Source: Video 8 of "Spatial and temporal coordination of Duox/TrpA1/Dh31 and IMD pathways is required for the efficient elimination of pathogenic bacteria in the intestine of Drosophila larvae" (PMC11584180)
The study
The authors feed third-instar (L3) Drosophila melanogaster larvae food mixed with fluorescent bacteria, then film the intact, translucent larvae to follow where the bacteria are in the intestine over time, and test which host signals affect this.

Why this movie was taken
It tests the effect of a hormone added to the food. A control larva (called w- in the matching figure legend) was fed for 1 h with yeast, GFP-producing Lactiplantibacillus plantarum (Lp, a commensal bacterium) and hCGRP, the human counterpart of the fly gut hormone Dh31. It was then moved to a glass slide in a wet chamber without food. Green is the GFP of the bacteria; the dim green body outline and the separate bright spot outside the larva are not explained. Single panel, macroscope, one image every 5 min. The red clock gives time in hours, from 0 to about 9 h in the usable frames, although the caption says 12 h. No scale bar; the larva's orientation is not labelled.

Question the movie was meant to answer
Where in the larva are the fluorescent bacteria after feeding with the hormone, and does their position or brightness change over the following hours?

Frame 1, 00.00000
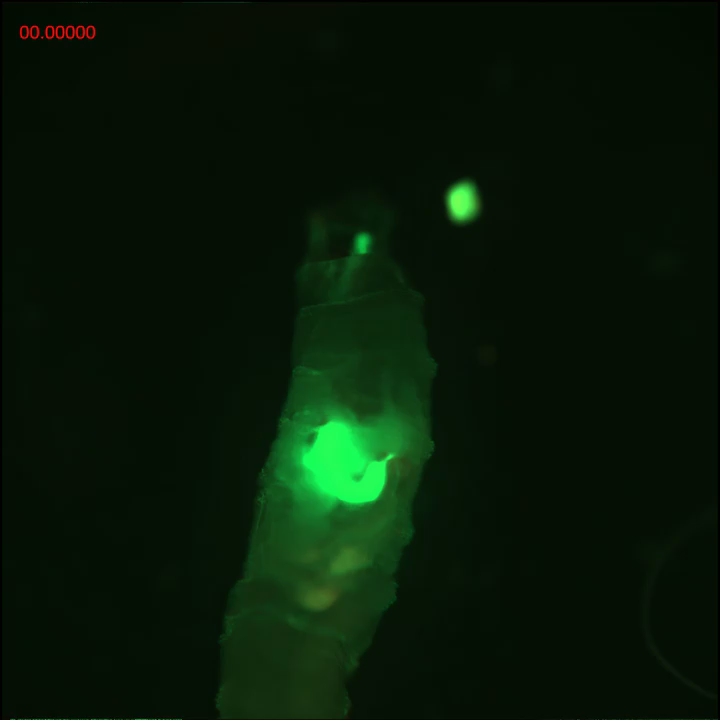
The larval gut is a muscle-wrapped epithelial tube: food passes from the pharynx through a foregut into the anterior midgut, then the acidic middle midgut, posterior midgut and hindgut. Peristalsis of the visceral muscle normally carries swallowed bacteria along with the food. In other work, Dh31-producing enteroendocrine cells at the junction of anterior and acidic midgut are needed for larval peristalsis there, where the gut is narrow and bent like a valve (PMC2933646); in adult flies, Dh31 contracts visceral muscle through its receptor and fed human CGRP acts similarly (PMC6138423). Feeding hCGRP here asks whether the hormone signal alone changes where a harmless commensal, *L. plantarum*, travels and how long it persists.

After the hour of feeding, most detectable GFP-producing bacteria are already concentrated in one gut loop, forming a dense, hooked mass that ends abruptly in a thin thread. The lumen probably narrows there, though one frame cannot distinguish a contraction from a bend or an emptier stretch. If the tapered end is the head, as seems likely, the mass lies about where the anterior midgut should be, and the small spot near the tip may be bacteria or food in the mouth or pharynx. Faint yellowish patches farther along the body may be autofluorescent food or tissue rather than bacteria. The core looks saturated, so bacterial numbers cannot be judged, and retention can only be tested over time.

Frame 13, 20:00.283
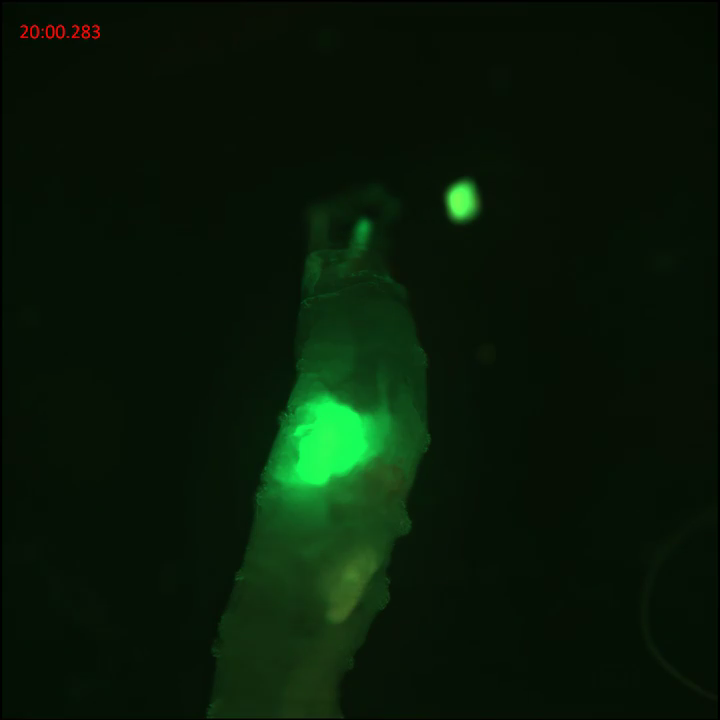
The gut is keeping its bacteria in the anterior loop while reshaping the loop around them. By 10 min on the clock (read as minutes:seconds), the hooked arm has drawn back and its thin thread is reduced to a small bright point beyond the tip. By 20 min the arm is no longer visible, and *L. plantarum* forms one compact, ragged-edged mass, slightly nearer the presumed head.

Visceral muscle contraction at the narrow end could push the contents back toward the wider part of the loop, which would fit hormone-driven contraction. The loop could equally have folded or rolled beneath itself, since the body segments and the yellowish patches behind also shifted.

No comparable GFP mass appears farther back, so there is no sign of bulk passage into the posterior gut. Those patches now look like one elongated body, which favours gut contents or a moving organ over fixed tissue. Twenty minutes is too short to establish lasting retention.

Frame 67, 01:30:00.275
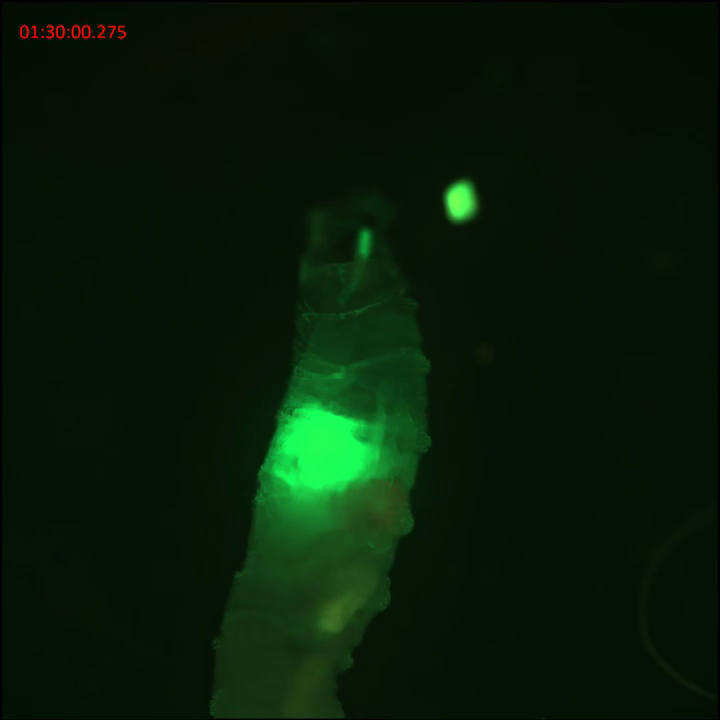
The gut is holding *L. plantarum* in the same anterior loop for a further 70 minutes, much longer than a single peristaltic wave. The mass remains compact and the hooked arm does not reappear. Its outline broadens slightly, but the notches along its edge change from one moment to the next, so the wall or overlying tissue is probably still moving and the bacteria shift locally without net travel.

This fits a hormone-maintained block at the rear of the anterior midgut, although no constriction is visible. With no food entering, reduced pushing from behind could also slow transit, and an untreated larva is needed to separate the two.

No GFP mass appears posteriorly. A small leak could be missed, because acid in the middle midgut can dim GFP and kill bacteria. The reddish region just behind the mass becomes clearer, perhaps another gut segment or its contents. The yellowish body persists but looks fainter and less sharply outlined, without moving steadily tailward.

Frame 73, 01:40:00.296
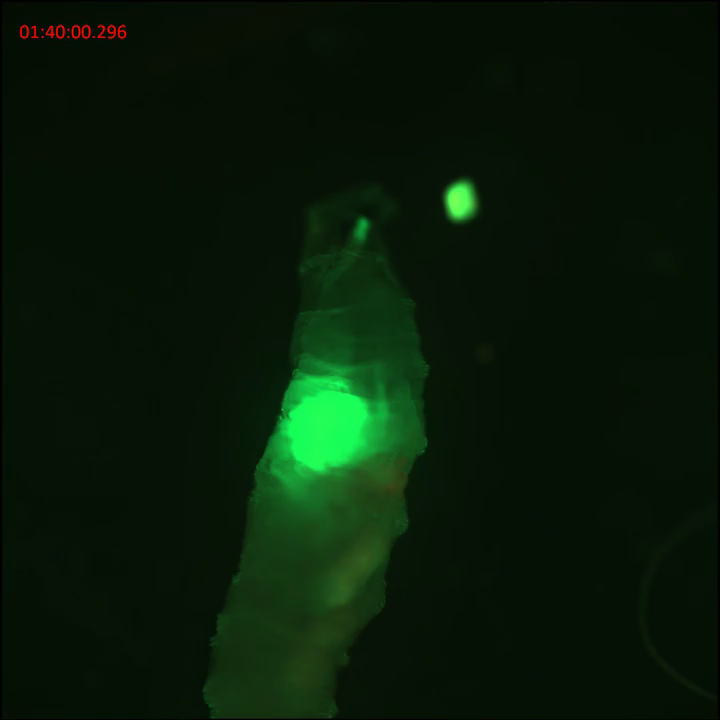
The gut still holds *L. plantarum* in one anterior pocket, and over these ten minutes the viscera shift forward within the body as a unit. The bacterial mass, the reddish region and the yellowish body all move a similar short distance toward the presumed head, while the segment bumps beside them stay almost in place. The gut is therefore probably sliding inside the body cavity, pulled by body or foregut movement, rather than pushing bacteria backward along its lumen. The spot near the mouth advances too, so the larva is apparently still moving.

The mass also changes from a notched patch into a smoother, rounder one, becoming narrower but longer while its bright area stays nearly the same. The gut wall may have tightened around its contents, or the folds that shadowed the edges may have moved away; neither reading implies bacterial loss, and the saturated core could hide a modest one. GFP still only fades into a short haze behind the mass, with no separate bolus farther back, so retention continues, but its cause remains untested here.

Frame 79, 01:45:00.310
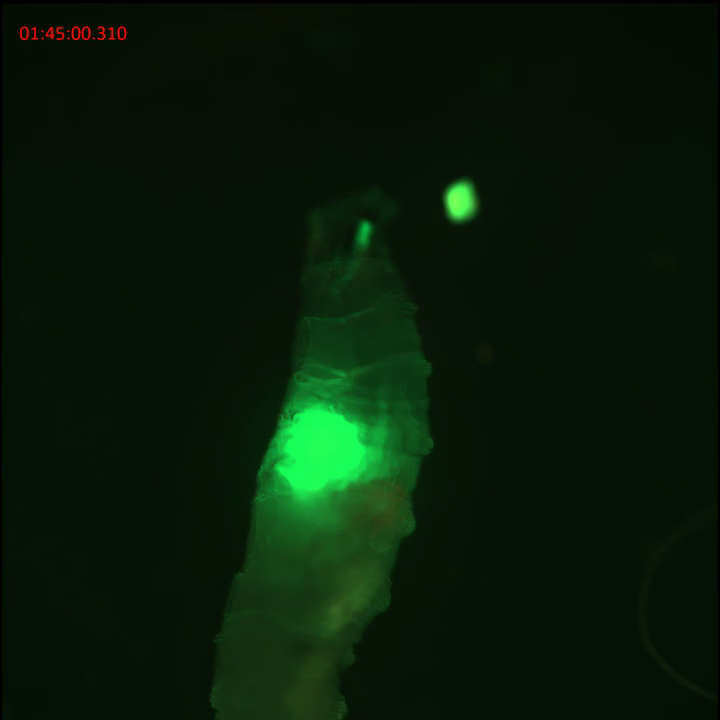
The viscera slide back toward the tail as a unit, undoing the forward shift of the preceding minutes while the gut keeps its load of *L. plantarum*. The bacterial mass, the reddish region and the yellowish body retreat by a similar distance, whereas the segment bumps beside them barely move lengthwise and the mouth spot retreats only a little. This reversal supports the idea that the gut slides within the body cavity, probably moved by body-wall or foregut muscle, and the retreat should not be read as bacteria advancing along the lumen.

The mass also regains its ragged edge without clearly shrinking or growing, just as the cuticle folds over it become sharper. Overlying tissue and focus therefore probably explain much of the notching, which weakens my earlier suggestion that it showed bacteria shifting locally. The GFP haze moves back with the mass and no separate bolus appears behind it, so retention survives this displacement, though the hormone's role remains untested.

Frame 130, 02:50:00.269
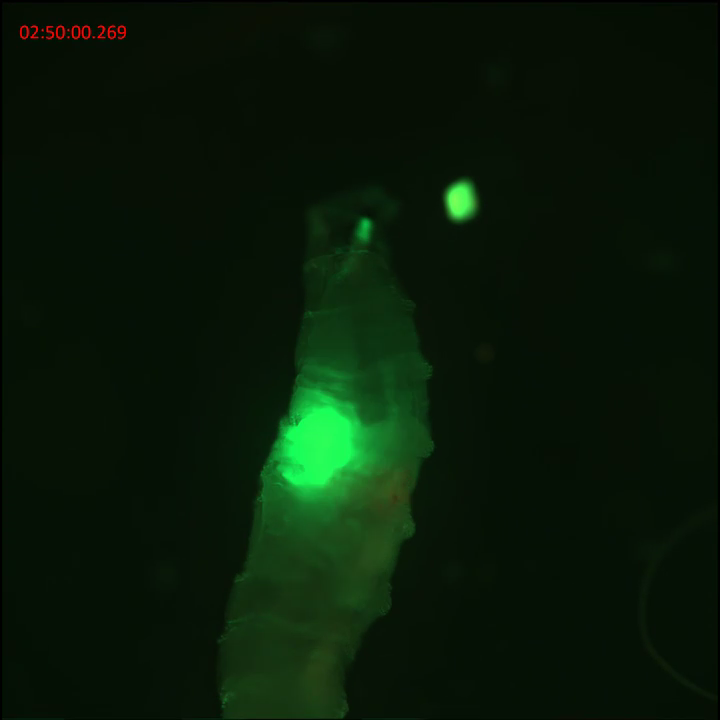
The gut keeps *L. plantarum* in the anterior pocket for another hour, although the viscera still slide back and forth. The bacterial mass moves forward by 2:00, back by 2:20, and forward again at 2:25, ending close to where it began. A sliding gut that repeatedly returns its load to the same place, with no separate GFP mass behind it, suggests the bacteria are confined within their gut segment.

The saturated core becomes narrower from about 2:00, losing about a fifth of its area by 2:50, mainly because its inner side draws in. The gut wall may be tightening around the contents, perhaps as fluid is absorbed without new food. A turn of the loop or slightly dimmer GFP would look similar, so this does not show bacterial loss.

The yellowish body farther back fades and loses its outline while the reddish region persists beside the mass. Posterior contents may be emptying or moving deeper, but no expulsion is visible. If emptying, transit would be continuing behind a retained anterior load, which fits a local block better than a gut-wide standstill.

At 2:20 alone, a bright spot appears near the rear edge of the visible trunk in the red channel, with nothing matching in GFP. The same image has a red fringe along the body, so the larva probably moved between the two captures; the tail swinging into view is likely, and GFP-filled gut is not.

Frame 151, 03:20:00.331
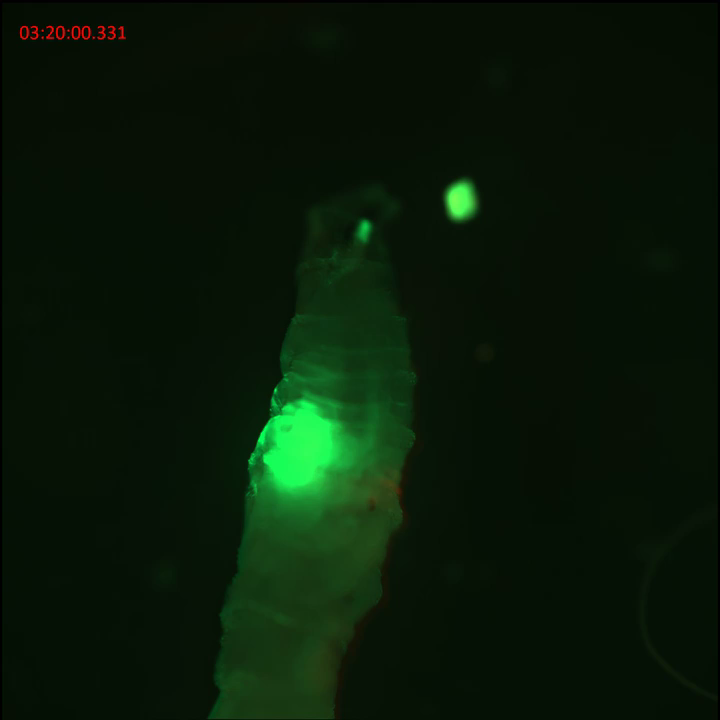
The larva bends and wrinkles its trunk, but the gut still keeps *L. plantarum* in the same anterior pocket. Until 3:15 the bacterial mass makes only small excursions. By 3:20 the trunk has swung sideways while the head stays nearly in place, carrying the mass and the reddish region with it by about the same distance. This is whole-body movement, not transport along the gut. Body-wall muscle has probably shortened on the side nearest the mass, where the cuticle now buckles into folds. The thin red fringe along the opposite flank is probably a colour offset from movement during capture.

The new notch in the mass appears beside those folds, so it more likely reflects overlying cuticle than bacterial loss. The retained load therefore survives active bending, and the larva's continued movement argues against general paralysis as the reason transit has stalled. It does not show whether the visceral muscle, which is controlled separately, is contracted, relaxed or still. No separate GFP mass appears posteriorly.

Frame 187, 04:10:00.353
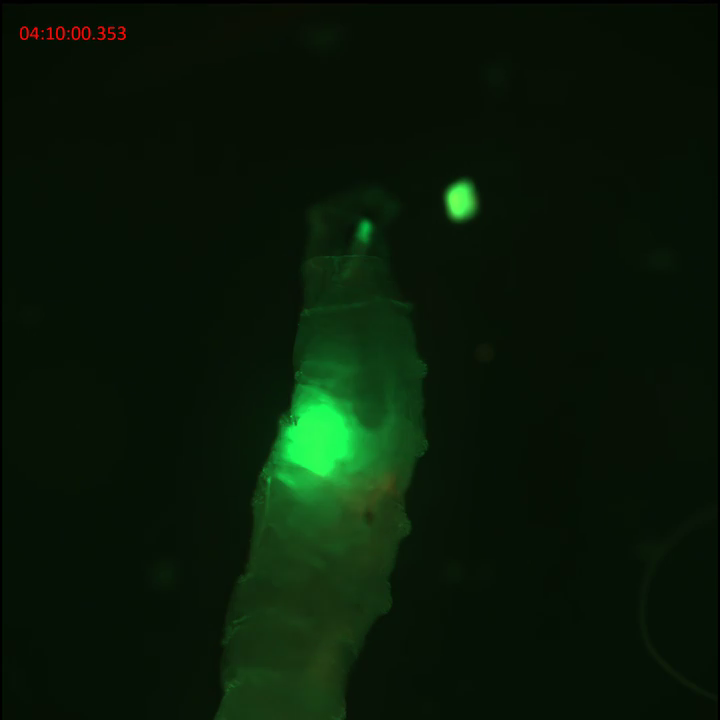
The gut holds *L. plantarum* in the same anterior pocket for another 50 minutes while the larva keeps moving. The trunk straightens by 3:30, bends to the same side around 3:55, and straightens again by 4:00. The head then draws in, wrinkling the front segments and pulling the mouth spot back, and extends by 4:10. The bacterial mass slides forward by 3:45, farther forward during the 3:55 bend, back by 4:00 and forward again, so these are reversible displacements, probably from body-wall contractions acting on the viscera.

The notch seen at 3:20 disappears once the trunk straightens, supporting cuticle folds rather than bacterial loss. When the mass lies forward, its bright core looks smaller and a dimmer lobe shows behind it near the flank; at 4:00, with the mass back, the lobe merges and the core regains most of its area. The lobe may be bacteria in a deeper gut fold or light scattered by tissue, but it stays attached, with no GFP mass farther back.

The bright red posterior spot seen at 2:20 returns at 3:55, again with a red body fringe and no matching GFP. Movement between captures, with the tail swinging into view, is the likely explanation, and it is not evidence of bacterial passage. Retention now exceeds four hours, but its dependence on hCGRP still needs an unfed-hormone comparison.

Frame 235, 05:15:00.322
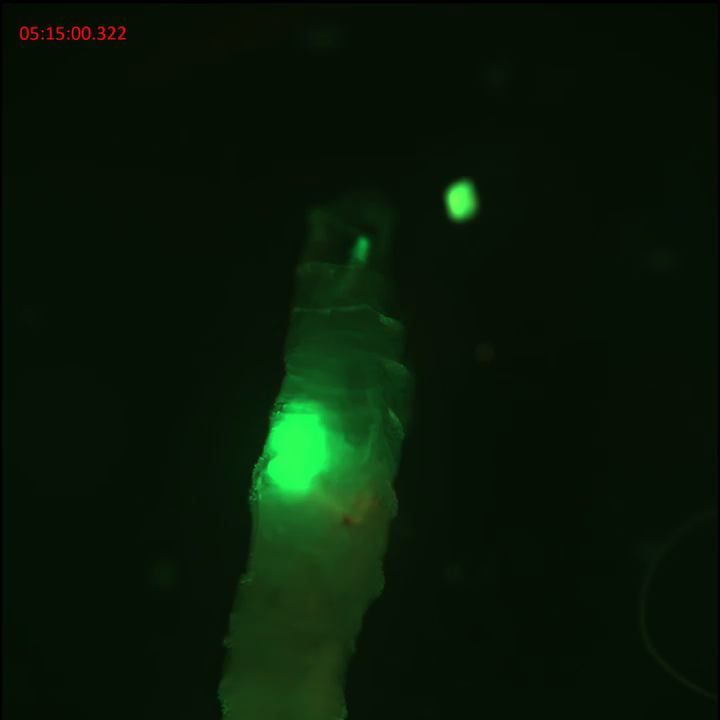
The gut holds *L. plantarum* in the same anterior pocket past five hours, while the larva still flexes around it. Until 5:00 the mass makes only small reversible shifts. By 5:15 the head has drawn back and the front of the trunk has shifted sideways. Folds now buckle the flank opposite the mass, so body-wall muscle has probably shortened on that side. The mass and reddish region move together, making this body movement rather than luminal transport.

The core looks longer and smoother after the bend, and the dim lobe behind it is no longer distinct. The lobe may have merged with or slipped under the mass, or the tissue scattering its light has shifted; nothing shows it travelling tailward.

A small signal enters briefly at the posterior edge of the field, bright in the GFP channel at 4:25 but in the red channel at 5:00. In red it far outshines the bacterial mass, which is almost dark there, so it is probably an autofluorescent or reflective part of the tail, such as a spiracle, rather than GFP-filled gut. Bulk retention is clear; a small leak beyond the visible trunk would still be missed.

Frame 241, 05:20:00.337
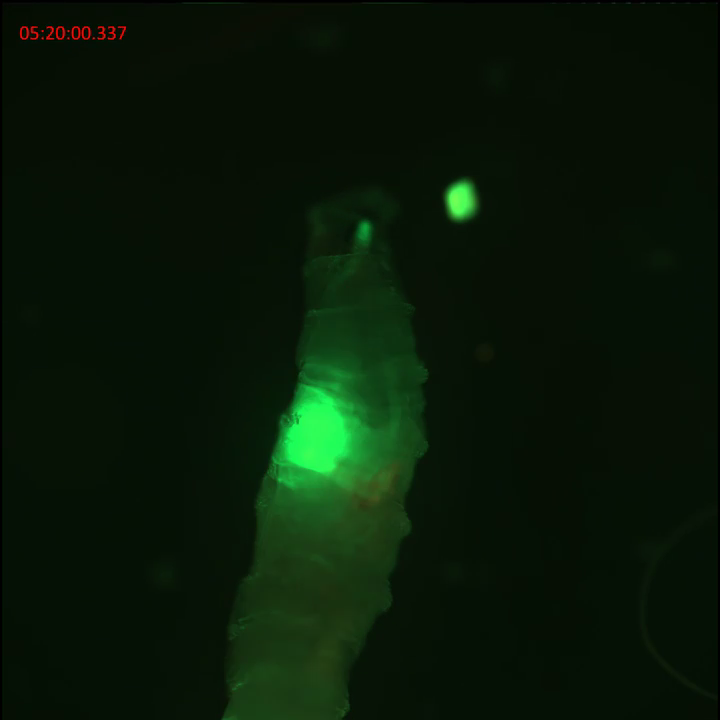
The larva releases its bend while the gut keeps *L. plantarum* in the same anterior pocket. The folds that buckled the flank opposite the mass at 5:15 have flattened, so the body-wall muscle there has probably relaxed. The front of the trunk swings back and the head extends a little, carrying the mouth spot forward. The bacterial mass and reddish region swing sideways with the trunk and also move forward, while the nearby segment borders barely change lengthwise, so the viscera have again slid within the body wall.

The saturated core becomes shorter and rounder, and the dim lobe reappears behind it, still attached. As at 4:10, the lobe shows when the mass lies forward, and here a sharp cuticle-like crease separates it from the core. Light scattered by folded tissue is therefore more likely than bacteria escaping, although a deeper bacterial pocket remains possible. No separate GFP mass appears farther back, so the pocket has held its load through another bend and release.

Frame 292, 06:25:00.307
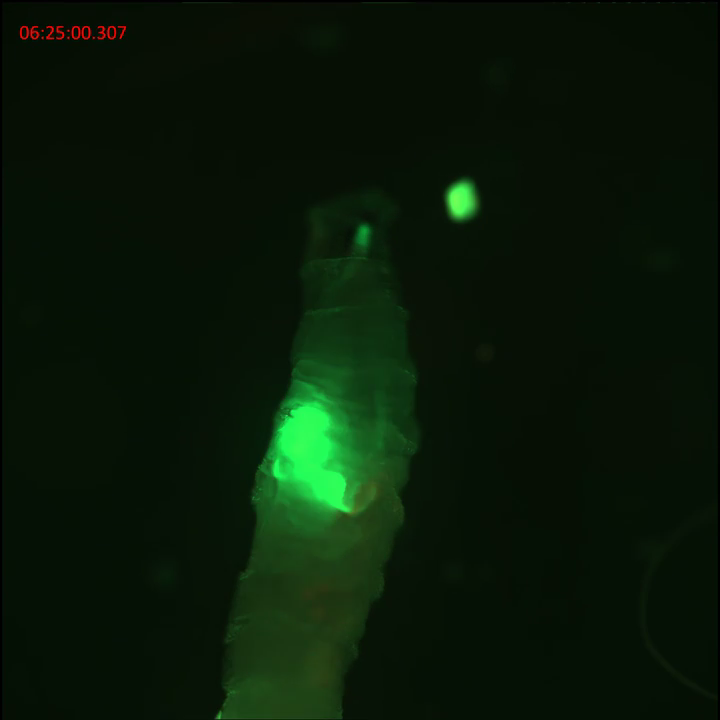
The anterior gut loop begins to change shape around its *L. plantarum*, the first clear change in hours that sliding of the whole viscera does not explain. Until 5:55 the bacterial mass stays compact and makes only small reversible shifts. At 6:00 its inner rear corner shows a small point, and by 6:10 this is a tapered lobe reaching toward the reddish region, now a curved outline that is probably the adjoining gut segment. At 6:20, with the whole mass forward, the lobe is shorter and blunt, and by 6:25 it is again long, joined to the main mass at a slight waist and ending in a point.

Visceral muscle may be squeezing bacteria into the rear arm of the loop, with a brief retreat, and they stop at a narrowing. Alternatively, the loop rolls back and forth, exposing an arm already full, as in the hooked mass at the start. No GFP continues past the tip, so bacteria have not visibly passed this point.

A bright signal returns at the posterior edge of the field, first in the red channel at 6:10 and then as two separate spots in the GFP channel at 6:20, mostly gone by 6:25. Paired spots that are also bright in red favour tail structures such as the posterior spiracles over bacteria in the hindgut.

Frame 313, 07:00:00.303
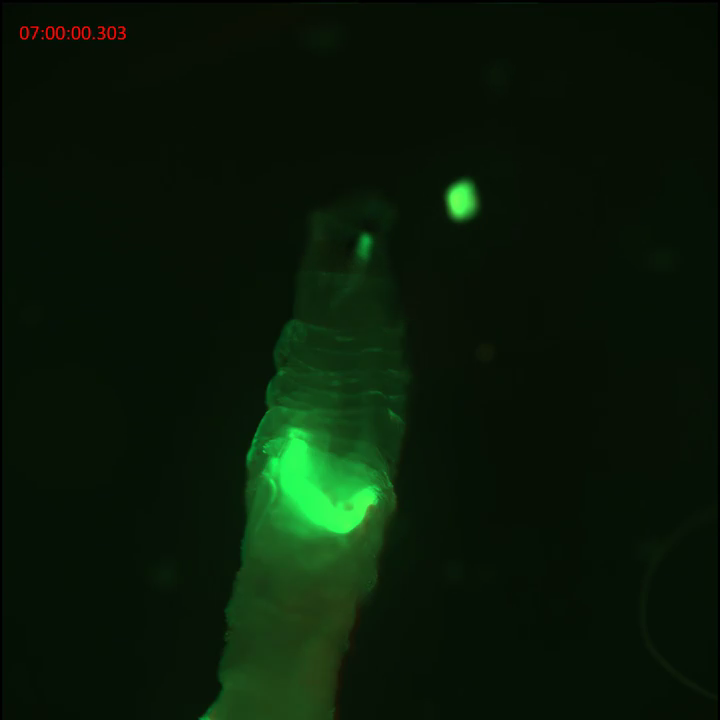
The gut is now letting *L. plantarum* into the next arm of its loop, so the pointed end seen at 6:25 was not a fixed stop. The lobe extends by 6:35, and by 6:40 a thin tongue curls forward along the reddish outline, thickening slightly by 6:50. Because the trunk is nearly still over those minutes, bacteria creeping along a narrow lumen, probably squeezed by visceral muscle, explain this better than whole-body movement.

By 7:00 the front segments have contracted into deep folds, the mass has shifted tailward, and a broad GFP-filled arm curves across the body where the reddish region lay. The original arm is narrower, suggesting that contents moved between arms, perhaps helped by body-wall pressure. The contraction may also have turned the loop into view, so the last jump is less certain.

This U recalls the hook at the start, so bacteria may be re-entering the same arm. It still ends abruptly, with no separate GFP mass farther back: redistribution within the anterior loop, not clear escape.

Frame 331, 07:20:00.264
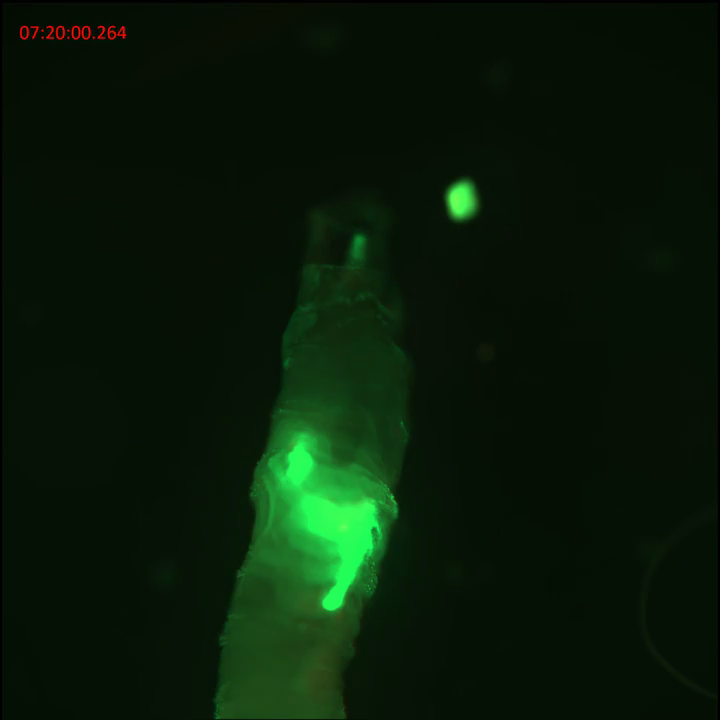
The gut now appears to be moving *L. plantarum* tailward, the first sign that the anterior hold may be giving way. As the front segments relax and their folds flatten by 7:05, the U persists. By 7:15 its far arm has thickened into a broad rear corner. Between 7:15 and 7:20 a narrow, round-ended tongue of GFP extends from that corner well behind the original pocket, while the cuticle ridges beside it stay nearly in place, so sliding of the whole viscera cannot explain it.

The first arm meanwhile thins, leaving a small anterior remnant separated from the main mass by a dimmer gap. A visceral muscle squeeze there, pushing bacteria into a relaxed segment behind, would explain both changes. An unfolding loop that brings an already filled arm into view remains possible.

My earlier reading of redistribution within the anterior loop may now be too narrow, although the tongue remains attached and could still be in anterior midgut. Fading hormone action is a guess; no detached bolus is visible yet.

